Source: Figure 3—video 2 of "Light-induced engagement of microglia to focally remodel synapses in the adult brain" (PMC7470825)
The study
The authors use a two-photon laser to make a tiny focal injury at or beside single synaptic structures in the retrosplenial cortex of living, anaesthetised adult male mice, film the same dendrites and axons before and after, and test what part microglia play in any changes.

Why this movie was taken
It belongs to the microglia-depletion experiment. The mouse had been fed PLX3397, a CSF-1 receptor inhibitor, for 4 weeks to remove microglia. In this "Near-Spine-PD" (photodamage) type, a line scan about 1 µm long is aimed about 0.5 µm from a dendritic spine, so that the spine is not hit directly. Green is EGFP (Thy1 promoter) in a subset of cortical pyramidal neurons, here a dendrite; red is tdTomato in microglia (Cx3cr1-CreERT2). An orange line marks the laser target. A title card comes first; the printed clock is in minutes: 0' is before photodamage, then every 10 min to 120'. No scale is given for the movie.

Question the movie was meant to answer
In a microglia-depleted brain, do the spines along the dendrite, or any remaining microglial processes near it, change over 2 h after nearby photodamage, and if so how?

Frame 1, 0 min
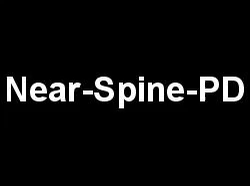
The system is a pyramidal-neuron dendrite in the retrosplenial cortex of a living, anaesthetised mouse, together with whatever microglia remain around it. EGFP fills the neuron's cytoplasm, so it outlines the shaft and its spines, the small actin-supported protrusions that receive most excitatory synapses. In adult cortex most spines persist for days or longer, while a minority appear or vanish. Microglia, labelled with tdTomato, normally sweep fine processes through the tissue and, as other work shows, send them within minutes toward laser injury, guided largely by ATP acting on P2Y12 receptors. Microglia depend on CSF-1 receptor signalling to survive, so four weeks of PLX3397 should have removed most of them, though some may persist.

The laser will injure a spot about 0.5 µm from a spine. If spines are then lost or formed only when microglia respond, this dendrite should stay largely stable; if the damage acts directly on the neuron or through astrocytes, its spines could still change. EGFP loss alone could also mean bleaching, so a spine's shape and later return matter.

The tissue's state cannot be judged yet: this frame is only the title card naming the injury type, showing neither dendrite nor microglia. The coming pre-damage image must supply the baseline.

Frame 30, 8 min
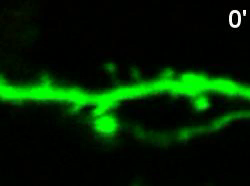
Before injury, the dendrite carries a mixed population of spines, which is the baseline for judging later loss or gain (the printed clock reads 0'). On its lower side, two short protrusions slant off the shaft, and the tip of one meets a large, bright, round head with no dark gap between them. This could be one spine with a big head on a short stalk, or a stubby spine pressed against a separate bouton; EGFP alone cannot tell, because it marks cytoplasm and not membranes. EGFP brightness roughly tracks volume, so in either case the head is large, which in other work goes with strong, long-lived synapses. A second, smaller bright head sits on the same side further along. The opposite side bears thinner, dimmer spines, one with a small head on a barely visible neck; such spines are generally less stable, and being faint they are also easily lost from view by a slight focus shift.

A thinner EGFP process with slight swellings runs below the dendrite, probably an axon. No clear tdTomato process lies nearby, consistent with depletion, although a field this small could lack microglia by chance. The laser target is not yet marked, so the spine at risk is unknown.

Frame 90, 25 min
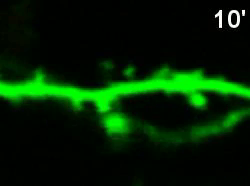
The dendrite has come through the first 10 min after injury without losing its shaft continuity or any identifiable spine. The laser was aimed at the junction between the large round head and the tip of the stubby protrusion facing it, yet both remain. A shaft cut or badly injured nearby would be expected to bead as calcium and water enter and the cytoskeleton breaks down; this one does not, so the damage is probably sublethal.

The round head now lies further along the dendrite relative to that protrusion, looks less compact, and a slightly darker seam has appeared where the two had met. The thin process shifted the same way, and a faint EGFP trail links it to the head. So the head may be a bouton on that probable axon, carried along by local tissue movement or swelling, rather than an actively moving spine head; a spine head whose stalk has thinned is still possible.

On the opposite side, one thin spine is fainter and its neighbour brighter, within what refocusing could produce. No tdTomato process has arrived, as expected after depletion.

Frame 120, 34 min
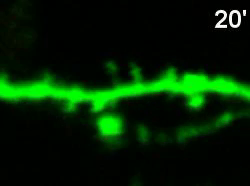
Twenty minutes after injury by the printed clock, the dendrite still keeps its identifiable spines, including those nearest the laser target. The large round head is compact and bright again, so its earlier dimming was not lasting EGFP loss or collapse. A faint EGFP shoulder beside the neighbouring stubby protrusion points toward it and could be a thin neck, which keeps a spine head as likely as a bouton.

On the opposite side, the two thin spines persist. One now shows its stalk joining the shaft, more likely a neck brought into focus than new growth. The shaft looks lumpier further along but stays continuous, so this is not clear injury beading.

The probable axon is the exception: its stretch nearest the round head now appears as separate faint swellings. Mild damage could bead a thin axon this way, but so could part of it leaving focus; later continuity would favour focus. No tdTomato process has reached the site.

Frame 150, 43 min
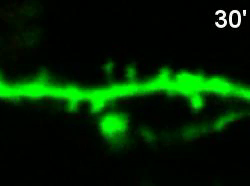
Thirty minutes after injury, the dendrite still holds every spine I can identify, including the stubby protrusion and round head beside the laser target. If the laser had directly started spine removal, a shrinking head or withdrawing neck might be expected by now. Neither is clear, though slower loss remains possible.

The round head has a faint trace of EGFP between it and the shaft, modestly favouring a thin spine neck over a separate bouton, although the gap between the head and the stubby protrusion's tip has become darker. A dim tail on its far side, slightly more extended than before, could be another neurite passing out of focus, so its identity stays open. The smaller head further along looks longer and narrower, more likely a change in tilt or focus than growth.

The probable axon keeps the swelling nearest the round head, but the middle swelling has faded and the stretch beyond is still much fainter than before injury. Mild beading would leave such an isolated swelling, and so would a thin axon dipping out of focus; this time point cannot separate them. No tdTomato process is recognisable near the site, so this early stability coincides with no visible microglial contact.

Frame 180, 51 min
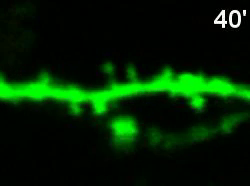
Forty minutes after injury, the dendrite still keeps all its identifiable spines, including the stubby protrusion beside the laser target. The smaller head further along is rounded again, so its earlier narrowing was not lasting shrinkage. One thin spine opposite shows a rounder head, within what refocusing could produce.

The main change is that the large round head now stands clear of the stubby protrusion it touched before injury, with a dark gap between them. The head moved further along the dendrite while the shaft barely shifted. The nearer swellings of the probable axon moved the same way, so the head and axon probably share a tissue layer at a different depth that drifted relative to the dendrite. The faint EGFP nub at the shaft stayed behind and no longer bridges to the head. This weakens my earlier case for a spine neck and favours a bouton, though a neck too thin to see remains possible. If the stubby spine and bouton were synaptic partners, their contact may have loosened, but a depth shift in a flat view would look the same.

The axon looks more continuous beyond the swelling nearest the head, which weakens the idea of injury beading. No tdTomato process is recognisable nearby, so the spines' persistence still coincides with no visible microglial contact.

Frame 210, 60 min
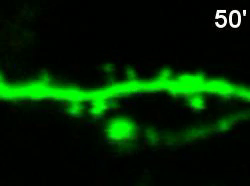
Fifty minutes after injury, the dendrite still holds all its identifiable spines, with a continuous shaft. The stubby protrusion beside the laser target now narrows slightly near its base and widens at its tip, so it may be a short-necked spine whose neck is better resolved. A real shape change is possible, but one time point cannot show it.

The faint nub beside it is clearer and ends short of the round head. It may be a small separate spine, though not clearly a new one, since a trace of EGFP was there earlier. This further weakens its reading as the round head's neck. The head and the axon's swellings shifted back along the dendrite together, again suggesting a shared tissue layer, though the head has no visible link to that axon.

One thin spine opposite has a dimmer head but keeps its place and faint stalk, so it is not yet lost; focus could explain the fading. No tdTomato process is recognisable nearby.

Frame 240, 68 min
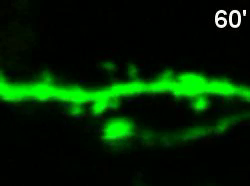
One hour after injury, the dendrite still holds every spine I can identify, and the clearest change is a possible gain. The faint nub beside the stubby spine at the laser target is brighter and better defined, and has become more distinct over the last two time points. A small spine enlarging as actin assembles could do this, but so could a pre-existing one coming into focus or turning sideways. Focus is a real concern, because other spines changed too: the thin spine opposite has a fainter stalk, and the one further along looks broader at its base.

The round head is more oval but still bright, and has again moved with the probable axon against the dendrite's spines. The axon's swelling nearest it has faded into a faint streak, again arguing against lasting beading. No tdTomato process is recognisable nearby, so if the nub is really growing, it does so without visible microglial contact.

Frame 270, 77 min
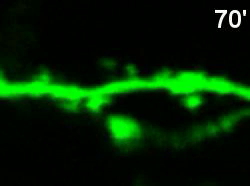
Seventy minutes after injury, the dendrite still keeps its identifiable spines, but the possible gain at the laser target has not held up. The small nub no longer stands apart and appears only as a shoulder on the stubby spine. A short-lived protrusion retracting could do this, but a tilted or refocused pre-existing one is likelier, so my suggestion last time of an enlarging spine is weakened.

The tissue also shifted: the spines on the laser side moved one way along the dendrite while the round head moved the other, again suggesting separate depths. The next spine along the same side, away from the round head, looks dimmer and smeared along the shaft, and the thin one opposite keeps its head but has almost lost its stalk. Both need watching, though refocusing could explain them.

The probable axon blurs into haze reaching toward the round head, which fits a bouton on that axon without proving it. No tdTomato process is recognisable nearby.

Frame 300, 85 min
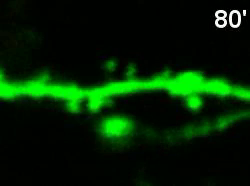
Eighty minutes after injury, the dendrite still holds all its identifiable spines, and the two I flagged last time look safer. The spine next to the stubby one, which had smeared along the shaft, is again a distinct short protrusion joined to it. The thin spine opposite has a rounder, sharper head, with at most a trace of stalk. Several spines sharpening together, along with the smaller head further along, points to a better focal plane rather than simultaneous regrowth, so the earlier fading was probably not retraction.

The small nub beside the stubby spine remains only a faint shoulder, giving no support for a lasting new spine.

The round head and the axon's swellings moved back along the dendrite by similar amounts while the dendrite's spines barely moved. The axon is sharper too, and its faint trail runs toward the head, adding to the case for a bouton, though no clear join is visible. No tdTomato process is recognisable nearby.

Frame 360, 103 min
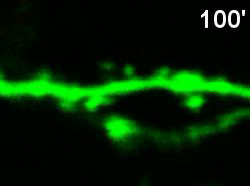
Between 80 and 100 minutes after injury, the dendrite keeps its shaft and its identifiable spines, while the large round head's identity becomes clearer. By 90 minutes the head tapers on the side facing the probable axon, and a faint EGFP trail runs from that taper into the axon; both persist at 100 minutes. So it is probably a large bouton on that axon, although overlap at different depths could still mimic a join. The dark gap between the head and the stubby spine it met before injury remains open. The near-continuous axon also argues against lasting injury beading.

The thin spine directly opposite the laser target is the one at risk: its head, distinct at 90 minutes, is roughly a third dimmer at 100. It could be shrinking, but it has recovered from similar dips before, and the laser-side spines also smear along the shaft while another opposite spine sharpens, so tilt, motion or refocusing is likelier. The nub beside the stubby spine reappears only as a sideways shoulder, not clear growth. No tdTomato process is recognisable nearby.

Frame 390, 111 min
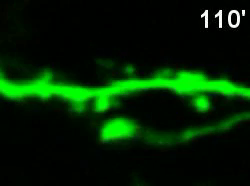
The dendrite reaches 110 min after injury with a continuous shaft, and the one spine whose survival is now in doubt is the faintest thin one, directly opposite the laser target. Its head has dimmed again by nearly half, to a barely visible streak with no stalk. It could be shrinking, because its thin neighbour and a broader spine further along dimmed far less, by roughly a fifth. A focal change is still at least as likely: a faint out-of-plane EGFP haze at the field's edge has brightened, as it did at 10 and 70 min when this spine also dimmed and then recovered.

The laser-side spines that looked smeared at 100 min stand upright again, so that was not retraction. The stubby one nearest the target is now a distinct column, and the nub beside it is only a weak shoulder, still no convincing gain.

The probable axon now forms an almost unbroken process up to the round head, strengthening its reading as a bouton and further weakening lasting injury beading. The head's flattened edge is probably motion during scanning, because the spines shifted against it again. No tdTomato process is recognisable nearby.

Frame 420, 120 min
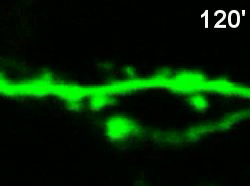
The dendrite ends the 2 h with a continuous shaft and no convincing spine loss or gain. The faintest thin spine, in doubt at 110 min, persists as a dim spot at its usual place, still about 40% dimmer than before injury. Its neighbour again shows a stalk reaching the shaft, so that fading was probably focus. For the faintest spine a focal shift is likely too, since out-of-plane EGFP at the field's edge is at its brightest, but partial shrinkage cannot be excluded. The stubby spine nearest the target leans and its side nub is clearer. That nub has been visible as a nub or shoulder since about 20 min and only varies in clarity, and the spine's slant before injury would have hidden it, so I would not call it new.

The round head has lost its flattened edge, supporting scan motion as the cause, and still tapers toward the probable axon, as a bouton would. A dark gap still separates it from the stubby spine it met before injury.

No tdTomato process became recognisable near the site at any time point. Stability without visible microglial contact would fit a need for microglia in such spine changes. One dendrite cannot show it: these spines might have stayed stable anyway, and comparison with microglia-intact mice is needed.

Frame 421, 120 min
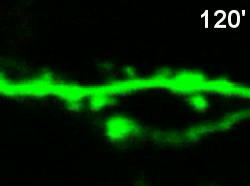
The dendrite, its spines and the probable axon show no change, because this is the same 120-minute image held on screen. No further biological time has passed, so the sameness is not extra evidence that the spines are stable.

The state at 2 h therefore stands: the shaft is continuous, the identifiable spines remain on both sides, the round, probable bouton still tapers toward the axon, and no tdTomato process is recognisable nearby. The injury was evidently mild enough for this stretch of dendrite to keep its structure. Intact shape does not show that the synapses still work normally, since EGFP reports cytoplasmic volume and not receptors or transmission. Spines could also be lost or added after imaging stopped.

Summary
Pyramidal neurons receive most excitatory input on spines, and in other work microglia send processes to laser injury within minutes. Here PLX3397 should have removed most microglia, and EGFP reports the shape of one dendrite for 2 h after damage beside a spine (times from the printed clock).

At 0' the dendrite carried stubby and thin spines on both sides, and the stubby spine at the target met a large round head with no gap. From 10' to 120' the shaft stayed continuous without clear beading, so the injury was probably sublethal, and the stubby spine persisted. The clearest lasting change was that the round head separated from it: a seam at 10' widened into a dark gap by 40' and stayed open. The head moved with a nearby probable axon and by 90–120' tapered into it, so it is probably a bouton.

A nub beside the stubby spine was brightest at 60' and remained as a shoulder or nub to 120'. Thin spines opposite dimmed and sharpened, mostly within what focus could produce; the faintest, opposite the target, ended as a dim spot. No tdTomato process became recognisable nearby.

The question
I saw no convincing spine loss or gain over 2 h, and no recognisable microglial process near the site to respond. The 0' image sets the baseline, 10–60' covers the period when a microglial response would be expected, and 100–120' shows spines that had seemed to fade still present.

The companion movies help with the comparison. With microglia intact, tdTomato gathered around the same type of target by 10', so a response of that kind would have been seen here; yet the spine beside that target also survived 2 h. In other depleted movies, a spine hit directly disappeared by 10', and an axon near a targeted bouton showed a side protrusion by 10' with no tdTomato present. So some changes after such injury occurred without visible microglia.

The movie answers partly. It describes this dendrite fairly clearly, except for the nub and the faintest thin spine. It cannot show that microglial absence caused the stability: each condition is one example, injury strength is not reported here, and most spines might persist for 2 h anyway.

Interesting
1. The round head, probably a bouton, met the stubby spine at 0' but stood roughly half a micrometre farther from the shaft by 50–120', judging scale from the laser line. If they were synaptic partners, contact might have loosened; because the head moved with the axon, drift between depths is likelier. Confidence is moderate for a bouton and for the visible gap, low for lost contact. Three-dimensional stacks, then electron microscopy of the same site, could test both.

2. The nub beside the stubby spine brightened to 60', then persisted less clearly. It could be a motile protrusion testing for contacts, but tilt or focus is at least as likely, and the spine's slant at 0' could have hidden it. Confidence is low. Faster stacks before and after injury, with an actin label and sham-irradiated dendrites, would separate these.

3. The probable axon was joined faintly to the head at 10', broke into separate swellings at 20–30', and looked nearly continuous by 90–120'. This could be recovery from mild beading, though a focal change is likelier, and no microglia were visible to assist. Confidence is low. Volume imaging with an axonal calcium indicator could show whether the swellings were injury-related and reversible.

